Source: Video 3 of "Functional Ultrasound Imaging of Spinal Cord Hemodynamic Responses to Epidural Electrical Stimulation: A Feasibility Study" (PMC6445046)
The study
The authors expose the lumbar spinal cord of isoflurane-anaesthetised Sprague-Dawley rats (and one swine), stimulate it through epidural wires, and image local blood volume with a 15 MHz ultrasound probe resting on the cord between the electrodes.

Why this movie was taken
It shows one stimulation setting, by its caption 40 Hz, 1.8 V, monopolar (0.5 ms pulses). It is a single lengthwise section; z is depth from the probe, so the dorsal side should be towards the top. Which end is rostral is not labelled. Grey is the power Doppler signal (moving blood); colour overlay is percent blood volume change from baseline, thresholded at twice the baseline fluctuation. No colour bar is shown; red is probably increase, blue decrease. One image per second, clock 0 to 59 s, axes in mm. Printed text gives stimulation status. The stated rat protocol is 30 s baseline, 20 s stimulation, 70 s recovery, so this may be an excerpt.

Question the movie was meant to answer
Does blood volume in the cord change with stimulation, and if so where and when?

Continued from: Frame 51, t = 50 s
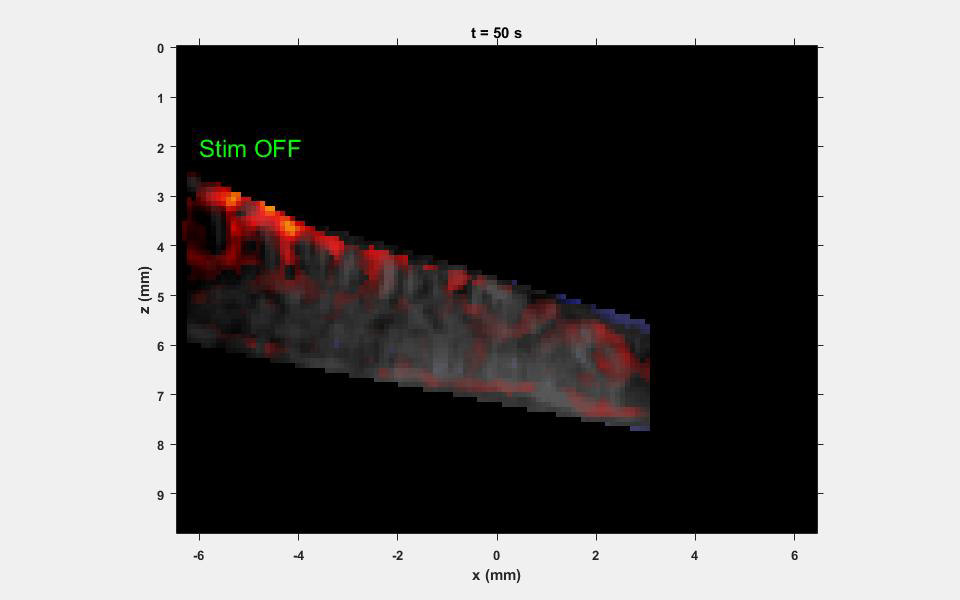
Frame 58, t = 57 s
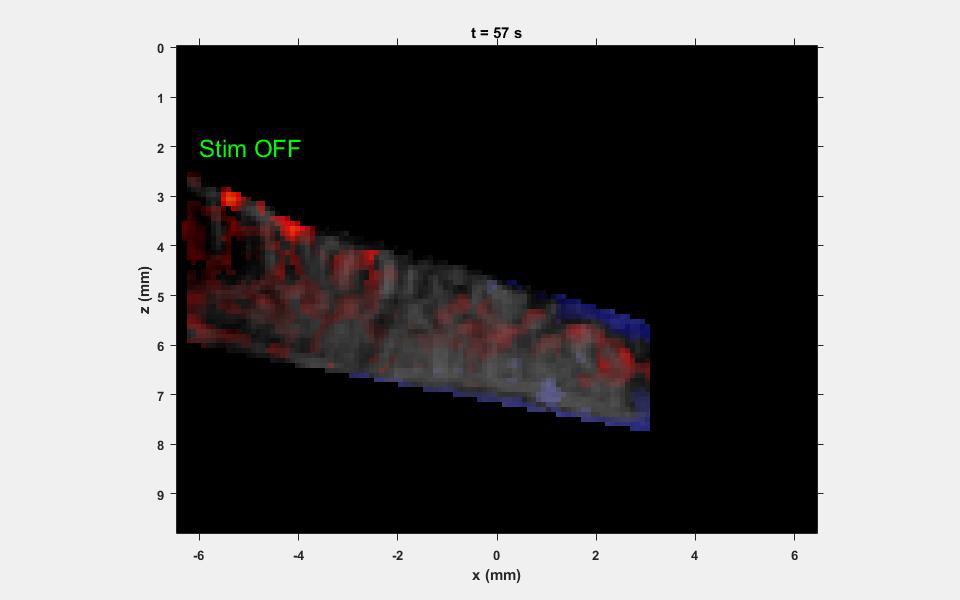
The cord's dorsal hyperaemia is nearly over about 28 s after the pulses ended. The strongest surface peak holds until about 54 s, while its neighbours begin to fall then; by 57 s three small remnants are left, two at the shallower end and one nearer mid-cord, and the other mid-cord dorsal gains disappear. The contrast between filled gaps and unchanged penetrating vessels has also gone. Late drainage or returning arterial tone could explain this, but movement may have hastened it.

The interior behaves differently: from about 54 s, weak gains reappear in deeper tissue at the shallower end and in central mid-cord, so my picture of steadily emptying parenchyma no longer holds. At that same second, the ventral margin flips from gain to loss from mid-cord to the deeper end and the dorsal-edge loss there jumps, and all three then grow. Mixed reversals without pulses could reflect a slow tilt or out-of-plane drift, spontaneous vasomotion or a pressure change; vessels within the plane shift by less than about 0.05 mm. A small patch of loss just inside the ventral edge is less easily dismissed, but does not establish a true undershoot.

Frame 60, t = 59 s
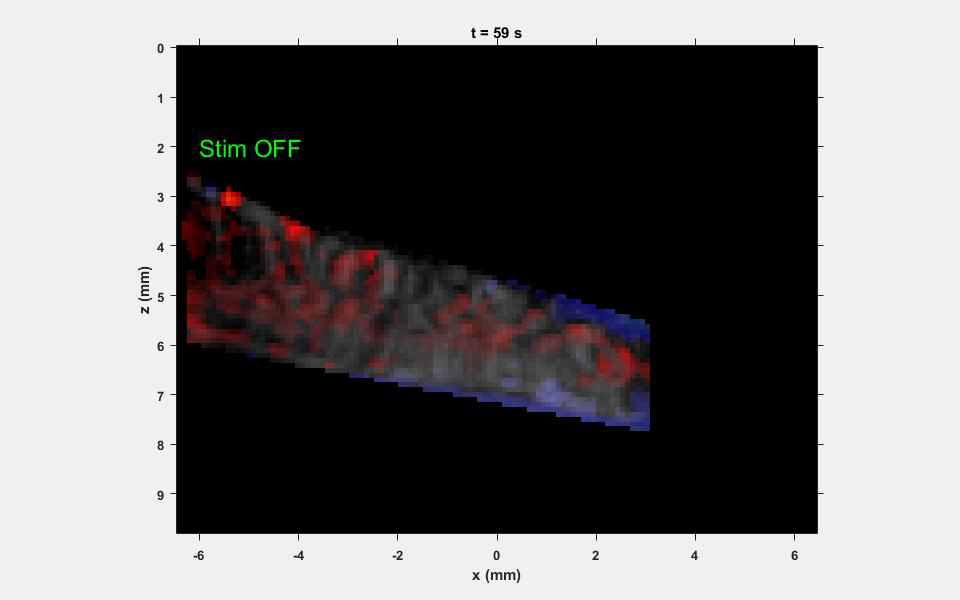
The cord has not returned to its resting blood distribution when the movie ends, about 30 s after the pulses. The dorsal surface remnants fade slightly, as late venous drainage or recovering arterial tone would allow, but gains in the deeper shallower-end tissue persist and spread a little. Weak central gains also hold.

The ventral loss now widens inward from the deeper-end margin, joining the small patch into a band, and the dorsal-edge loss creeps toward mid-cord. Losing volume beyond the edge makes a late undershoot or constriction more plausible than I allowed. Losses on both deeper-end edges with gains between also fit a simple up-or-down shift poorly, although tilt or out-of-plane movement could still produce them, as could slow vasomotion.

Overall, the best-supported answer to the question is a dorsal rise that appears as stimulation is marked on, builds during it and decays over tens of seconds; its latency cannot be timed closely because the map seems averaged over time. That time course suggests neurovascular coupling, but without neural or pressure recordings it cannot prove it.

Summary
Epidural pulses probably excite dorsal-column and root fibres, whose synaptic targets release signals that relax arterioles, so local blood volume rises over seconds. This movie shows only the vascular end of that chain.

No response was flagged until 8 s. At 9 s, the first frame marked on, scattered dorsal gains appeared, and by 10 s they formed a nearly continuous band. The shallower-end dorsal focus strengthened until about 25 s, though clipping hides its true peak, and a second dorsal focus grew at the deeper end until about 27 s. Weaker gains spread along the ventral margin and, by 28 s, through the interior. Beneath the main focus, ventral tissue lost volume from 11 s, most at 13 s, and had recovered by about 28 s.

Stimulation was marked off from 29 s. The hyperaemia outlasted it. Mid-cord gains were already weakening from 26 s, the main focus contracted from switch-off, and surface gains held until about 54 s. Interior gains fell largely in two steps, at 33 to 34 and 46 to 47 s. By 59 s, small surface remnants, weak interior gains and deeper-end marginal losses remained, so the cord had not fully returned to baseline. The vessels stayed within about 0.05 mm of their places, but out-of-plane movement may have shaped some changes.

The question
Yes, blood volume changes with stimulation, but the movie answers only partly. When is fairly clear: no flagged change at 0 to 8 s, onset near 9 to 10 s, growth through 12 to 23 s, persistence at 31 s and decay through 35 to 57 s. Exact latency is not, because the map seems averaged over time. Where is clear for the strongest response, the dorsal surface and inward branches at the shallower end (12 and 31 s). It is less clear for weaker deep and ventral gains, and for losses at 12 and 59 s.

Companion movies help. All five trials in one show shallower-end dorsal gains, a 1.0 V movie shows a weaker response there, and one without stimulation shows no flagged change, though in a different-looking section. Without neural or pressure recordings, neurovascular coupling is still not established, nor are pressure and movement excluded. The clipped scale prevents measuring peak size.

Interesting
First, the ventral loss peaks and partly recedes while dorsal gain grows, then reverses before switch-off. It recurs in trials 1 and 2 of the companion movie (one may be this same recording), but not during stimulation in trials 3 to 5. Inhibited ventral circuits or brief flow redistribution could explain it. Confidence that it occurred is moderate to high, that it is a regular response low, and in either cause low. Simultaneous ventral unit recordings and flow measurements, with and without blocking inhibitory receptors, would help.

Second, dorsal gains fill the gaps between penetrating vessels, whose cores change far less, from 12 s to about 50 s. Small arterioles and capillaries may expand proportionally more than large, already full vessels, although percent change also magnifies small gains in dim gaps. Confidence is high in the pattern but low in the cause. Motion-corrected super-resolution ultrasound, or two-photon imaging of superficial vessels, could measure individual diameters.

Third, the dorsal surface empties more slowly than deeper tissue, nearly steady from about 47 to 53 s. Pial veins may drain slowly, or surface arteries stay dilated, but the interior's stepwise falls complicate the comparison. Confidence is low to moderate. Directional Doppler, an unclipped scale and longer recovery recordings could separate these. The deeper-edge losses may not be a response at all: in the 1.0 V movie they wax and wane to 119 s.

